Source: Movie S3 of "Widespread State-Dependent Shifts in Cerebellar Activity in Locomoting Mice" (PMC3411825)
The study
The authors use two-photon calcium imaging and extracellular recording in awake, head-fixed mice on an air-cushioned spherical treadmill. They record from granule cells, molecular layer interneurons and Purkinje cell dendrites in vermis lobule IV/V (zone A), and ask how activity relates to rest, locomotion and external stimuli.

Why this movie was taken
It is the example recording for molecular layer interneurons during spontaneous behavior. Left: ΔF/F of 8 interneurons bulk-loaded with the calcium indicator Oregon Green BAPTA-1/AM, coded in shades of red (brighter red, larger ΔF/F). Field of view 56 µm (parasagittal) by 256 µm (mediolateral), stretched along the parasagittal direction for display, so cell shapes are distorted. Right: the same mouse seen from its right side by an infrared camcorder, standing on the ball. The printed number runs from 1 to 1000 and appears to be a frame count, not a time. The frame interval for this movie is not stated; interneurons were generally imaged at 14.2 frames per second.

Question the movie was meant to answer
Does calcium activity in individual interneurons vary with what the mouse is doing, and how do the cells compare with one another?

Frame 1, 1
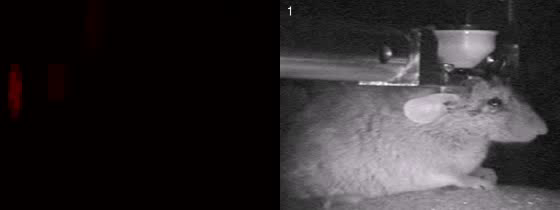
Molecular layer interneurons, the stellate and basket cells, are the inhibitory cells of the cerebellar cortex's outer layer. Mossy fibers carry sensory and motor signals to granule cells, whose parallel fibers excite both the interneurons and Purkinje cells. The interneurons then release GABA onto Purkinje cells and onto each other, shaping the cortex's output. Climbing fibers can also excite them through glutamate spillover, and gap junctions couple some of them. Vermal lobule IV/V receives much spinal input about limbs and trunk, so walking could plausibly drive these cells. The experiment asks whether it does, and whether neighbours respond together. Spikes open voltage-gated calcium channels, and Oregon Green BAPTA-1 reports the calcium rise, which typically outlasts the spikes by hundreds of milliseconds.

Activity is low and uneven at the start: one interneuron shows a moderate ΔF/F, two are barely above baseline, and the rest are dark. Dark cells need not be silent, since these interneurons often fire spontaneously and ΔF/F shows only changes from baseline. The mouse is crouched, its visible forepaws close together on the ball and its trunk sharply resolved, probably at rest, though a single frame cannot prove stillness. The one brighter cell may be firing, or still clearing calcium from spikes before the movie began.

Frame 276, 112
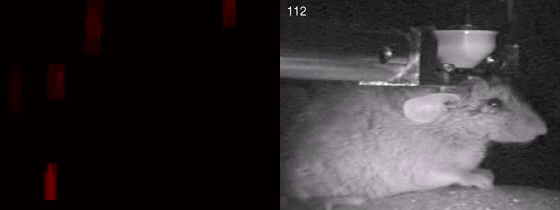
The interneurons are weakly active while the mouse makes small adjustments, then fall to a low floor once it sits still. The cell that was brightest at the start stays raised to about 60, so it was still firing in the opening counts, not just clearing earlier calcium. A second cell builds to a peak near 50. Both then fall within about 1 s at the usual imaging rate, and from 70 to 112 the group changes little.

The forepaws reposition between 1 and 25 and keep making slight shifts until about 65, when they become still. The extra activity therefore overlaps small movements and ends with them, which suggests that limb or postural signals through granule cells drive these two cells most. Those cells differ in time course, so the drive is probably unequally weighted.

After 70 the cells flicker from sample to sample, including one that is bright at 112. These flickers do not carry over to the next sample, as indicator calcium should, so they are mostly measurement noise. They cannot show that neighbours fire independently at rest.

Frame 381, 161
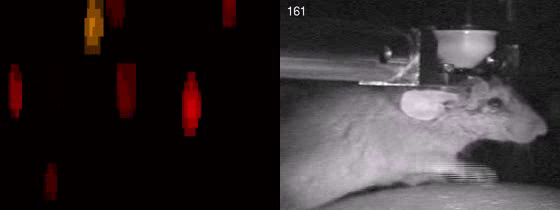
Most of the interneurons are excited together as the mouse starts to walk. Until 150 it sits still and the group stays at its resting floor. At 152 the trunk has lengthened and a forepaw is blurred, yet calcium is still low. By 154, about 0.15 s later at the usual imaging rate, eight patches show a signal, including both central cells that had been almost dark. By 161 the response has grown further, with the largest signal in a cell that was only weakly active before.

So calcium follows visible movement by about one sample. That fits limb feedback or motor commands reaching many granule cells and, through parallel fibers, many interneurons. The sampling and the indicator's own rise time are too slow to separate the two. Climbing-fiber spillover could contribute.

Amplitudes differ widely, and a sliver of a ninth cell at the field's edge stays dark, so the drive is shared but unequally weighted. Another cell is dark only in the single sample at 161, which is noise. Brain motion could distort ΔF/F, but a sustained response would argue against that.

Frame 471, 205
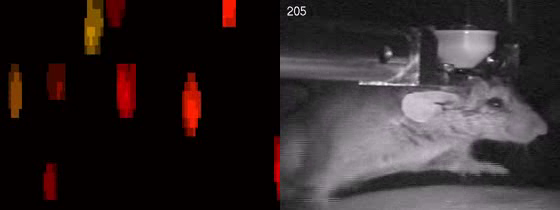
The mouse keeps walking and the interneurons' shared excitation keeps building. Stepping is vigorous from the start, with forepaws reaching and lifting and the hindlimb swinging into view, yet the average signal roughly doubles between 161 and 205, about 3 s at the usual imaging rate. That is too long for one brief burst with passive calcium decay, so renewed spiking probably sustains it. The slow growth could come from increasing granule-cell drive, or from calcium accumulating as spikes continue. In other mice, many interneurons of this lobule were also quiet at rest and active during treadmill walking (PMC7220378).

Cells join at different rates. A weak, noisy cell is strongest around 171 to 190 and already declining by 205. The cell cut off by the field's edge is silent until about 177 and then rises, while the central cells are still climbing. These changes last several samples and suggest different parallel-fiber inputs, though slow brain drift could contribute at the edge. Dips in single samples, such as one at 182, are within the noise. Locking to individual steps cannot be judged.

Nine patches are visible, although eight cells are stated.

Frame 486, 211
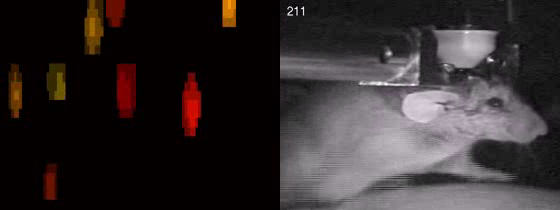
The mouse keeps walking, and the interneuron population stays strongly excited without a clear new event. Over this interval, roughly 0.4 s at the usual imaging rate, a forepaw goes from extended to lifted and flexed, then swings forward again as a blur while the trunk shifts. This continued stepping probably maintains mossy-fiber and granule-cell drive.

Individual cells rise and fall between samples about 0.14 s apart, without a common direction. Oregon Green BAPTA-1 usually decays too slowly to resolve such reversals as separate spike bursts. Some of these cells flickered just as much while the mouse sat still before walking, so measurement noise is the likelier source, with brain motion a possible addition. One weak cell seems to strengthen toward 211 and the edge cell drops and returns, but neither change can be told from this noise.

Amplitude rankings of single samples are therefore uncertain. Only changes that last many samples, such as the build-up since 161, can be read as changes in firing.

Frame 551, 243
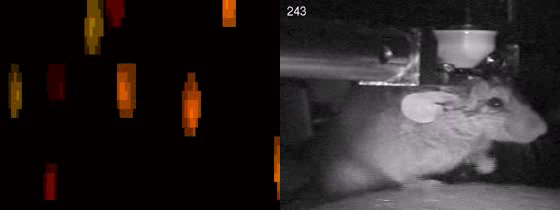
The interneurons' shared excitation climbs to its highest so far as the mouse goes from stretched-out walking to a gathered posture. Its trunk stays long and its forepaw keeps reaching until about 233. By 237 the hindquarters are coming forward, and at 243 the body is hunched with a forepaw held off the ball. This could be the end of the bout, or only a pause between steps.

Calcium has not fallen with the posture change. That is no proof of continued firing, because the indicator's decay outlasts spiking; if walking has stopped, the signals should fall over the next several counts.

The slow recruitment goes on, now about 6 s after movement began at the usual imaging rate. The edge cell keeps rising and becomes as strong as many others, and one central cell climbs from 221 to 243. Growing parallel-fiber drive probably explains this, although calcium accumulation, or slow drift in the edge cell's case, could help. Meanwhile one weak cell keeps fading although walking continues, so the cells do not simply follow one signal. A cell that looks nearly dark at 243 is bright one sample earlier, so its dip is noise.

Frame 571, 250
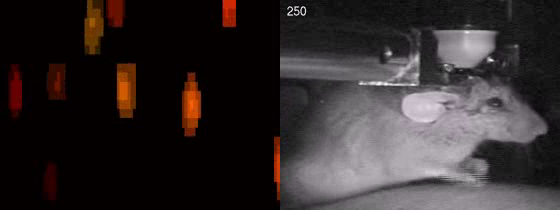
The mouse is still walking, and the interneurons remain broadly excited at about the highest level so far. The forepaw held up at 243 reaches forward by 245 and meets the ball by 247. The other forepaw comes forward at 249, and the trunk lengthens again by 250. The gathered posture at 243 was therefore part of a stride or a brief pause, not the end of the bout, so the test of calcium decay after stopping does not apply yet. Continued limb movement probably keeps mossy-fiber and granule-cell drive high.

Several cells, including the two central ones, look weaker at 249 than at 247. A dip within one or two samples is faster than Oregon Green BAPTA-1 usually reports, so it is more likely measurement noise, perhaps with some brain motion during the stride, than synchronized silencing. The slow build-up of the previous seconds has neither continued clearly nor reversed in this half second.

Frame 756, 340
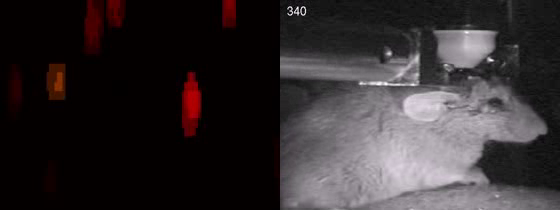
The interneuron population falls back toward its resting state as the walking bout ends, which provides the decay test that was premature at 243. Strides stop soon after 296, when a forepaw is lifted and the trunk blurred, but the forepaws still lift and shuffle until about 321. The cells weaken somewhat from 300, yet remain clearly active together through this shuffling. Once the paws are planted, they fall steeply between 321 and 336, about 1 s at the usual imaging rate, and by 340 the crouched mouse has sharply resolved fur and most cells are weak.

Activity therefore tracks limb movement and not only full strides, probably because granule-cell drive subsides as the paws come to rest. Slow calcium clearance and tapering spikes would both prolong the fall. A pure motion artifact should have vanished more abruptly.

The cells do not switch off alike. The edge cell and two others are near baseline by 340, while four others, including one central cell, keep moderate signals. Unequal residual firing or unequal calcium clearance could explain this. A cell that brightens alone at 340 does so in a single sample and cannot be read as firing.

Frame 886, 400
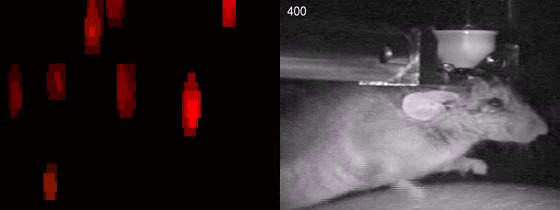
The interneurons are recruited together a second time as the mouse starts another walking bout, so the link between movement and shared excitation repeats within this recording. The mouse first stays crouched, and the post-walk signals sink to a low at about 360. A slight body and paw shift near 362 is followed within about 0.3 s by a joint rise in most cells, which lasts to about 370 and fades by 374. Limb or postural signals through granule cells probably cause this brief response, and brain motion is a less likely cause because it outlasts the shift.

The forepaws start to move at 385 and are stepping by 391. Most patches rise from 385 to 387, together with the first paw movement, and the response grows to 400, when the trunk is stretched and a forepaw is lifted. The cut-off edge cell stays dark.

One central cell is bright in the sample at 379, before the paws move, but is dark again in the next sample, so it gives no evidence of preparatory input. Recruitment is again uneven, though single samples do not rank the cells reliably.

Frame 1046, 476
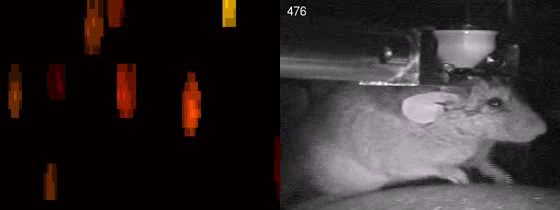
The interneurons reach a sustained shared plateau in the second walking bout. The mouse strides with blurred or lifted forepaws through 470; at 476 its trunk is gathered, yet one forepaw is still blurred. As at 243, this may be a stride phase or the beginning of a stop. The average signal climbs from 400 to about 417, some 2 s after stepping began at the usual imaging rate, and then holds. The climb is faster than in the first bout, where it took about 6 s.

Movement looks as vigorous as before, but the cells are recruited in different proportions. Several respond about as strongly as in the first bout. One central cell and the cell at the far edge reach little more than half their earlier level, and the cut-off edge cell only about a third. Bleaching should have weakened all of them, so each cell's parallel-fiber input or inhibition has probably changed, though slow drift of the tissue remains possible.

A cell at the field's border strengthens gradually from 411 to 476. Other ups and downs are brief and within measurement noise, so they give little evidence that activity moves from cell to cell.

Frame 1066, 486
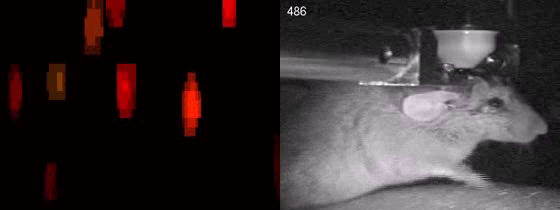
The mouse continues its second walking bout and the interneuron population stays excited, so the gathered posture at 476 was part of a stride or a brief pause rather than a stop. A forepaw lifts and flexes at 478, both paws are down at 480, the forepaws blur again at 482, and by 486 the trunk is stretched with a paw reaching forward. At the usual imaging rate this spans about 0.7 s, short enough for slow calcium clearance to bridge a brief lull in spiking. Ongoing limb signals through granule cells probably maintain the drive.

No cell changes in a way that stands out. One weak cell dims to almost nothing at 482 and returns faintly, and a central cell dips at the same sample, but both have flickered this much from sample to sample throughout, so measurement noise is the likelier reading. The differences in strength set up earlier in the bout persist: the same few cells remain the brightest.

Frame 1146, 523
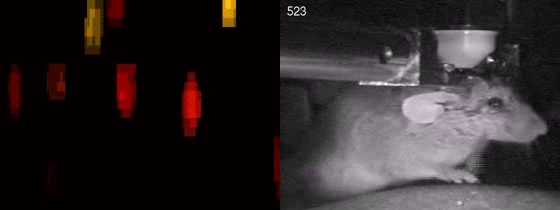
The mouse keeps walking and the interneurons hold their shared plateau. The hindlimb swings forward at 493, and the limbs reach in new postures through 520. By 523 the trunk is gathered with a blur near the forepaws, which has twice before been part of continued walking or a brief pause, so it does not yet mark a stop.

Averaged over the 2.6 s this spans at the usual imaging rate, the population stays level while limb movement also stays level, as expected if locomotion keeps granule-cell drive roughly constant. The more strongly recruited cells remain strong, and the cut-off edge cell and two others remain weaker than in the first bout.

One border cell strengthens slightly from 486 to 523, but by an amount close to its scatter. The central cell nearer the cut-off edge cell varies from sample to sample around a steady level. Activity therefore does not visibly pass from one cell to another. Cells that drop out in single samples, such as one nearly dark at 523, are probably showing noise.

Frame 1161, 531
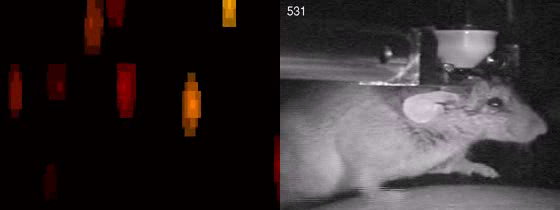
The mouse keeps walking and the interneurons stay broadly excited, so the gathered posture at 523 was again part of a stride or a brief pause. A forepaw lifts at 527, the forelimbs blur at 529, and by 531 the hindlimb has swung forward beneath a stretched trunk. This is about 0.6 s at the usual imaging rate, and the population shows no net change, so the drive from limb-related granule cells is probably steady.

The central cell nearer the cut-off edge cell looks stronger at 527 than at 523. A short burst of spikes could raise calcium this fast, and the rise overlaps the paw lift, but the cell varies by similar amounts throughout the bout, so one step cannot show step-locking. The other central cell and a weak cell flicker too fast for this indicator. Measurement noise is the likelier cause, as similar flicker occurs when the mouse sits still.

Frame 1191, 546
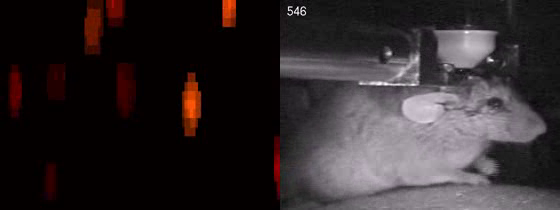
The mouse keeps stepping, more gently toward the end, and the interneurons stay excited as a group. The forepaws blur through 539 beneath a stretched trunk. By 542 both paws are down and the body is gathered, and at 546 one forepaw is lifted, a posture that has so far belonged to a stride or brief pause. At the usual imaging rate this spans about 1 s.

Limb movement lessens after 541, and the population has at most begun to slip below its plateau. Most cells dip at 542 and recover by 546, too brief for calcium clearance, so noise or brain motion is likelier than synchronized silencing.

A weakly recruited cell appears to peak near 539 and fade by 546. It is among the noisiest in the field, so this is not good evidence of a spike burst. The less strongly recruited central cell also varies around its usual level. The cells therefore still share an excitation that depends on ongoing movement, with no clear change in any one of them.

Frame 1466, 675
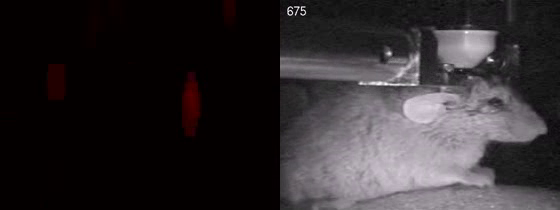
The interneuron population loses its shared excitation as movement stops after the second walking bout, repeating the decline after the first. From about 550 the mouse no longer strides, but its forepaws keep lifting and shuffling until 580, and the cells stay jointly active at a reduced level. When the paws become still at about 581, the signals drop by more than half within about 0.5 s at the usual imaging rate, and by 611 nearly every cell is dark. Spiking therefore probably persists while the paws move and ends soon after, as limb-related granule-cell drive subsides. The fast final fall is compatible with indicator clearance.

The cells again switch off unequally. One central cell, the far-edge cell and a noisy weak cell are at baseline by about 591. The other central cell and three more keep small signals for another second or so, and one of these remains slightly raised to about 660. Tapering spikes or slower clearance could explain these tails.

Between 611 and 675 the mouse sits still and the group stays at its floor. Faint signals in two cells around 632 are the end of these tails rather than new firing.

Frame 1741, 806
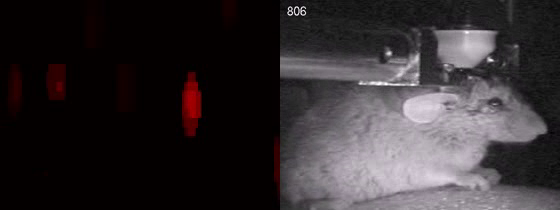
The interneuron population is briefly recruited together without a visible walking bout, then settles again. The cells are at their floor until about 700. The forepaws then shift forward on the ball in several small movements from about 703 to 721, and most cells rise weakly from 709 and stay raised until about 720, roughly 1 s at the usual imaging rate. The central cell nearer the cut-off edge cell responds most; its central neighbour and the edge cell hardly join. Limb or motor-command input through granule cells probably excites many interneurons during these adjustments. Brain motion remains possible. The response is only about a third of that during walking, so its size seems to grow with the amount of movement.

After the paws stop, the group returns to its floor within about 0.5 s. One border cell stays slightly raised from about 713 to 770, long enough to suggest continued firing of its own, either intrinsic or from sparse parallel-fiber input. The responsive central cell flickers, bright at 806 and dim between, with no slow rise that stands clear of the noise. Slight movement around 805 may contribute to its last brightening.

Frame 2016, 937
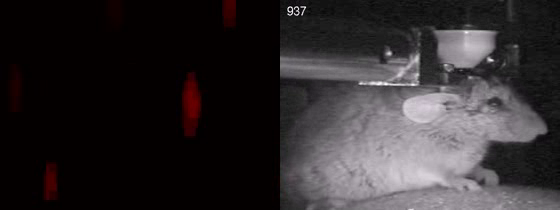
The interneuron population is recruited together again by a step-like readjustment, strengthening the link suggested at 719. The weak activity at 806 did not start a shared event. The mouse stays nearly still through 872 apart from a slight shift near 835, and the cells remain close to their floor with isolated flickers.

A forepaw lifts at 878 and is moved and replanted while the hindquarters blur at 886. Small paw movements continue to about 907. Most cells rise from 878 and are clearly raised from 893 to 906, about 2 s in all at the usual imaging rate, and less strongly than in walking. Limb feedback or motor commands through granule cells probably drive them together. One cell and the cut-off edge cell do not respond.

After the paws settle, most cells fall by 910, but the two central ones outlast them. One declines slowly, while its neighbour is strongest around 921 to 930 and then goes dark by 937. These differences last many samples, so unequal parallel-fiber input or mutual inhibition may prolong firing in some cells. A slight movement near 927 could also have renewed the drive.

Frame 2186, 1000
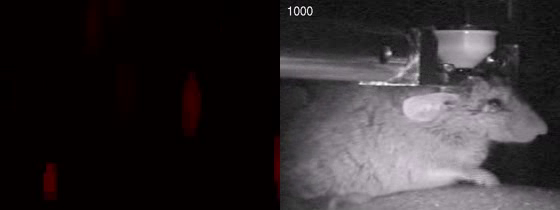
The interneurons settle to a low floor with the mouse at rest, closing the shared response that began near 878. The forepaws stay planted and the trunk nearly still from 937 to 1000, more than 4 s at the usual imaging rate. The central cell that outlasted most others sinks to near baseline by about 961, and the group average reaches its lowest around 985. With limb-related granule-cell drive gone, most cells probably fire little above their resting rate, which ΔF/F cannot show.

Other cells light up briefly at different samples, for example one near 950, a central cell near 965 and another cell at 977. Most of these flashes last a sample or two and are no larger than the display's usual flicker, so they cannot be read as selective firing. The faint signals at 1000 are of the same kind.

The forepaws move after the counter reaches 1000, but the calcium display has stopped updating, so this movement cannot be related to the activity shown. Across the recording, movement accompanies broad interneuron excitation and stillness its loss, in two walking bouts and several small adjustments, while causation remains inferred.

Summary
Molecular layer interneurons inhibit Purkinje cells and one another. Granule cells excite them through parallel fibers, relaying mossy-fiber signals about limbs, posture and motor commands. The calcium indicator reports their spiking indirectly and outlasts it.

Weak early activity in two cells ended when small paw shifts stopped (about 65), and the group then stayed at a low floor. Movement began by 152, and most cells were active together by 154, about 0.15 s later. The excitation built for about 6 s, to a peak near 245. It persisted while the paws shuffled, then fell steeply when they were planted (321 to 336). A slight shift near 362 gave a brief joint response. Stepping resumed from 385, with a plateau from about 417, and the signals dropped within about 0.5 s when the paws stopped at 581. Smaller joint responses accompanied paw adjustments at 703 to 721 and 878 to 907.

Walking probably raises granule-cell drive to the whole group, while each cell's own inputs and inhibition set its amplitude. Neither was recorded.

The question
The movie largely answers the question. Interneuron calcium clearly varies with behavior: low in stillness (70 to 150, 611 to 700), high in walking (161 to 300, 400 to 546), and intermediate with small paw movements. Other mice also showed low activity at rest and raised activity in treadmill walking in this lobule (PMC7220378). The cells share the increase but differ in strength, build-up and decline. Independent firing at rest is not established, because most resting flickers last one sample, too short for this indicator, and look like measurement noise.

Causation, feedback versus motor command, and step-locking remain unresolved. The display's mixed hue and brightness make amplitudes approximate, and nine patches appear although eight cells are stated. This is one mouse and one field, and external stimuli are not tested.

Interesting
First, small paw adjustments (362, 703 to 721, 878 to 907) bring joint recruitment, weaker than in walking, so the shared drive does not require a walking bout and may scale with movement. Confidence is moderate: the events repeat, but residual brain motion could contribute. Tracking each limb while imaging a calcium-insensitive reference dye would test this.

Second, in the first bout movement is vigorous at once, yet excitation builds over about 6 s. Granule-cell drive may grow, metabotropic glutamate receptors at parallel-fiber synapses may add to it, as they do in walking mice elsewhere (PMC7220378), or calcium may simply accumulate. Confidence is high for the build-up and low for its cause. Cell-attached recording with imaging would separate spiking from accumulation.

Third, the second bout, with similar movement, recruits the cells in other proportions: two reach little more than half their earlier signal and the cut-off edge cell about a third, while the rest are nearly unchanged. Inputs or inhibition may differ between bouts. Confidence is moderate to low, because slow tissue drift could mimic it. Many bouts with a structural reference channel would test it.

